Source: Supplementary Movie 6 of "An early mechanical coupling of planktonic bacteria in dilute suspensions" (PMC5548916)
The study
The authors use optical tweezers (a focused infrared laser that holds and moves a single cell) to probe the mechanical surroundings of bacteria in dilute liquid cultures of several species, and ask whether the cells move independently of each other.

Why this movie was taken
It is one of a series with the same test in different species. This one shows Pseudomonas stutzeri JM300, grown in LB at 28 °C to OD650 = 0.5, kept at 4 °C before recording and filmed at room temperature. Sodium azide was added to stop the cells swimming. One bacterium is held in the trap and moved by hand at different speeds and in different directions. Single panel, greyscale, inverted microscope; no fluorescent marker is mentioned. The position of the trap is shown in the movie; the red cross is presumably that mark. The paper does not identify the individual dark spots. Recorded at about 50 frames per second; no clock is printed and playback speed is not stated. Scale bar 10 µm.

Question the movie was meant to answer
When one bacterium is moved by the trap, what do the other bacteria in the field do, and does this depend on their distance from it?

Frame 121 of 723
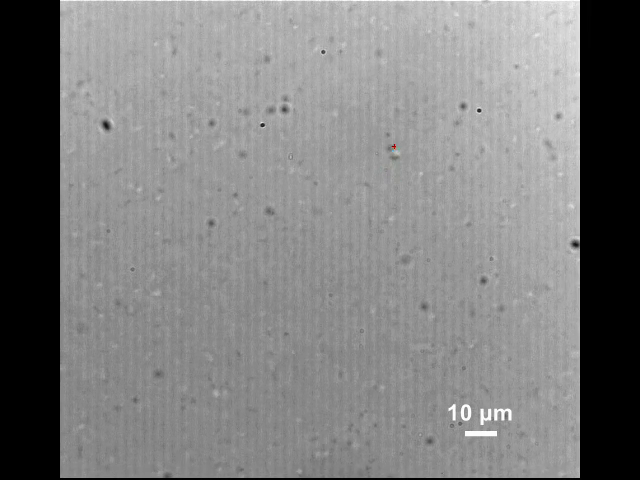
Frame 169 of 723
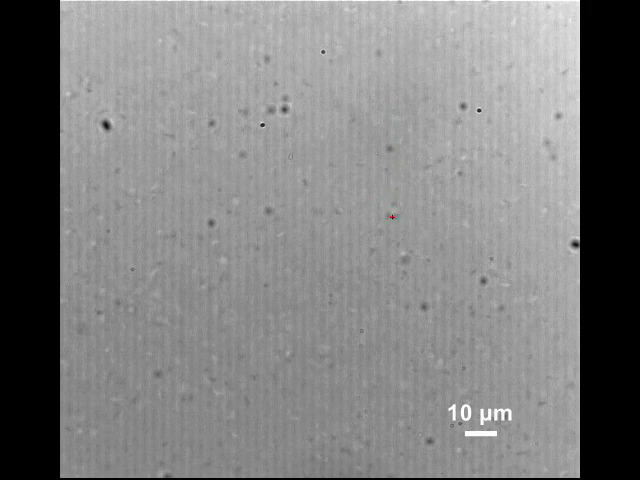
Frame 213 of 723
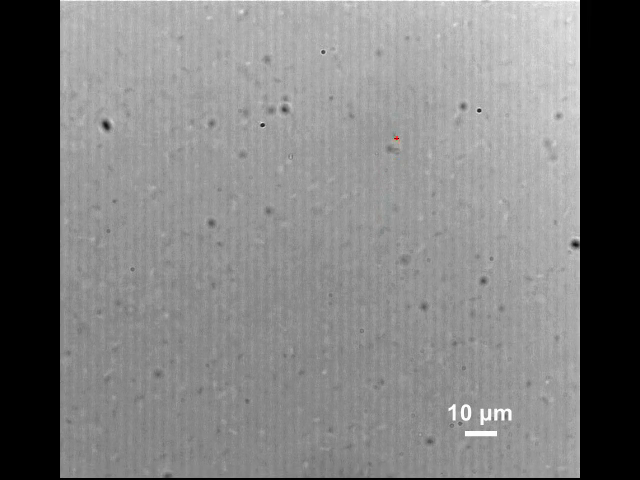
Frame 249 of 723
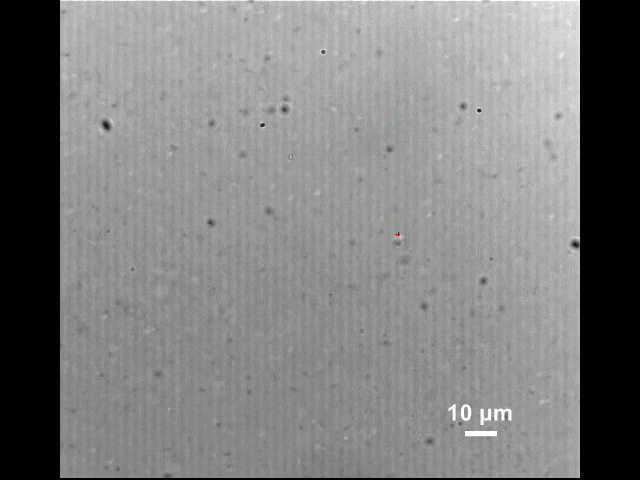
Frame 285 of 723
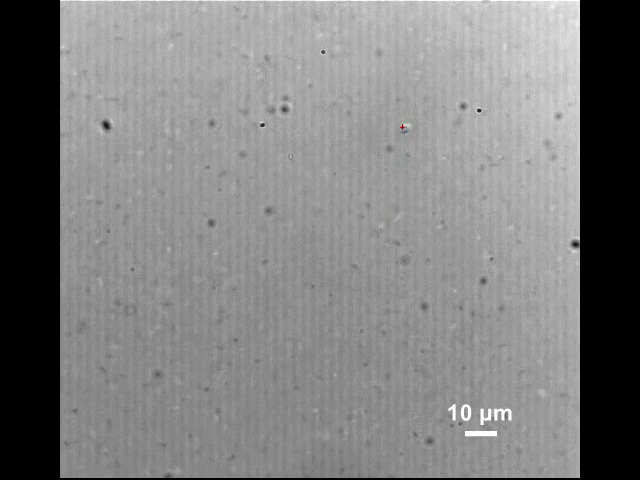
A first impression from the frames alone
Neighbours move about three times as far as flow round one bare bacterium should carry them. Seen: traceable specks follow the held cell, reverse with it and turn sideways when it does. Average shares of its travel are about 17% at 12–20 µm, 11% at 20–30 µm, 7% at 30–42 µm and 4–5% at 42–60 µm. No matching motion occurs while the trap is parked, and fixed optical dirt does not move. Known: a sphere dragged through plain fluid carries neighbours by an amount proportional to its radius, fading roughly inversely with distance. Inference: the pattern looks like fluid flow but needs an object about 2 µm in radius, larger than one visible rod. The cell may carry an invisible coat, companion cells or a piece of network. A continuous soft medium is also possible.

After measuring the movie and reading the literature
Neighbours move as in flow round large body
In one movie, when a laser-held body was dragged, other specks up to about 60 µm away moved much as liquid flow round a 3 µm-radius object would carry them, which is more than one bare bacterium should cause; several bacteria in the trap is the likeliest reason but is not shown.

What could not be tested comes first. No verified single cell or bare bead is dragged in this culture, and depth is not imaged, so the size of the held body is inferred. The available substitute, effective radius against apparent width, was not significant (0.41, p=0.18, 12 windows).

The motion itself is firm, in one movie with one held body. Tracks not chosen for motion give shares of the held body's travel of 17% at 12-20 µm, 12% at 20-30, 9% at 30-42 and 6% at 42-60, with almost no sideways bias. A parked-trap sham gives about nothing. An earlier pooled-image method gave shares near zero; I set it aside because static background dominates it.

The pattern resembles slow flow in a simple liquid. Shares fall roughly as one over distance, specks ahead or behind move twice as far as those abeam, and oblique specks are pushed sideways with the predicted sign. Most response is in the same six-frame step, without recoil, and undriven specks diffuse freely. The fit explains 49% of the variance and departs from the ideal pattern at 60-80 µm. A small same-direction delay and weak elasticity remain possible.

The strength corresponds to a radius of 2.95 µm, and to 2.17-3.64 µm in 12 of 12 time windows. One rod, measured by eye, suggests an excess of about 2.5-fold whatever the scale bar.

Why so large? The held image is wider than when parked in 12 of 12 moving windows and changes before the first stroke. The paper notes that reach grows when several bacteria are trapped. A clump is therefore my first choice, at about 50%. It is visibly multi-celled in only 1 of 3 measured movies: movie 5, whose radius is 1.4-1.5 µm nearby but 0.85 µm farther out. In movie 6 cells are not resolved. Movie 8 counts against a clump: its active body looks like one upright cell, yet gives about 2.8 µm by its scale bar, though an end-on chain could look alike. A coat or attached fragment is about 30%.

The paper reports the following and explains it by a network. For B. subtilis it plots amplitude times distance and argues against simple 1/r flow, reports elasticity, and finds no coupling for beads at 10 µm. Those results oppose my reading; the bead result also sits oddly with Stokes theory. New here are only the displacement field, angular test, lag test and radius for this movie. A bead and a verified single cell, dragged in this culture and in cell-free medium, would decide.

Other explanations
(1) Coat, flagella or attached network fragment on one or a few cells, in ordinary liquid: ~30%. For: early excess; movie 8; paper reports less coupling in hag mutants and after washing (B. subtilis). Against: growing visible body in movie 6; untested here. 
(2) Continuous viscoelastic network (authors' reading): ~12%. For: their microrheology finds an elastic part in B. subtilis cultures, their PBS and bead controls show no coupling, and an incompressible soft medium shares the far field. Against: no recoil and unconfined diffusion here. Weak or slow elasticity is not excluded. 
(3) Scale-bar error as whole cause: ~5%. Movie 8's amplitude is 4.66 µm by its bar against the paper's usual 3 µm. In movie 6 the radius is 9.4 px and one rod ~11x3 px by eye, so an excess of ~2.5 survives any bar, but rests on one rod measured by eye. 
(4) Laser-driven flow or tracking artefact: ~3%; parked sham and sideways controls are near zero, but the parked trap does not test flow from a moving hot spot.

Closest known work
PMC5548916 (opened; source and nearest): reports the following, an amplitude-distance plot for B. subtilis pairs and the caveat on several trapped cells; explains it by a network. Left as new: a displacement field for movie 6, its 2:1 angular ratio, lag test and effective radius. PMC9966259 (opened, passages only): B. subtilis eDNA aggregates; cites the source; matched passages show no flow analysis. PMC6418258 and PMC9440072 (search abstracts only): flow manipulation by optically driven bodies, and strain maps in polymers; no bacteria. Stokes far field is textbook knowledge.

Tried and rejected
Pooled image correlation gave shares of only 0-1.6%, peaking near zero. I reject it because fixed background and codec residue dominate, and the eye sees motion in a check, but it is a contrary result. Separating jittery from smooth tracks changed shares little within 42 µm, while smooth tracks gave lower shares farther out (5.1 against 6.4% at 42-60, 2.3 against 3.5% at 60-90), so far shares may include fixed marks. Movie 5's steep fall may be tracking bias or a boundary; unresolved. Radius against time order was also not significant (0.45, p=0.14). Absolute diffusion was not used because frame timing is uncertain.

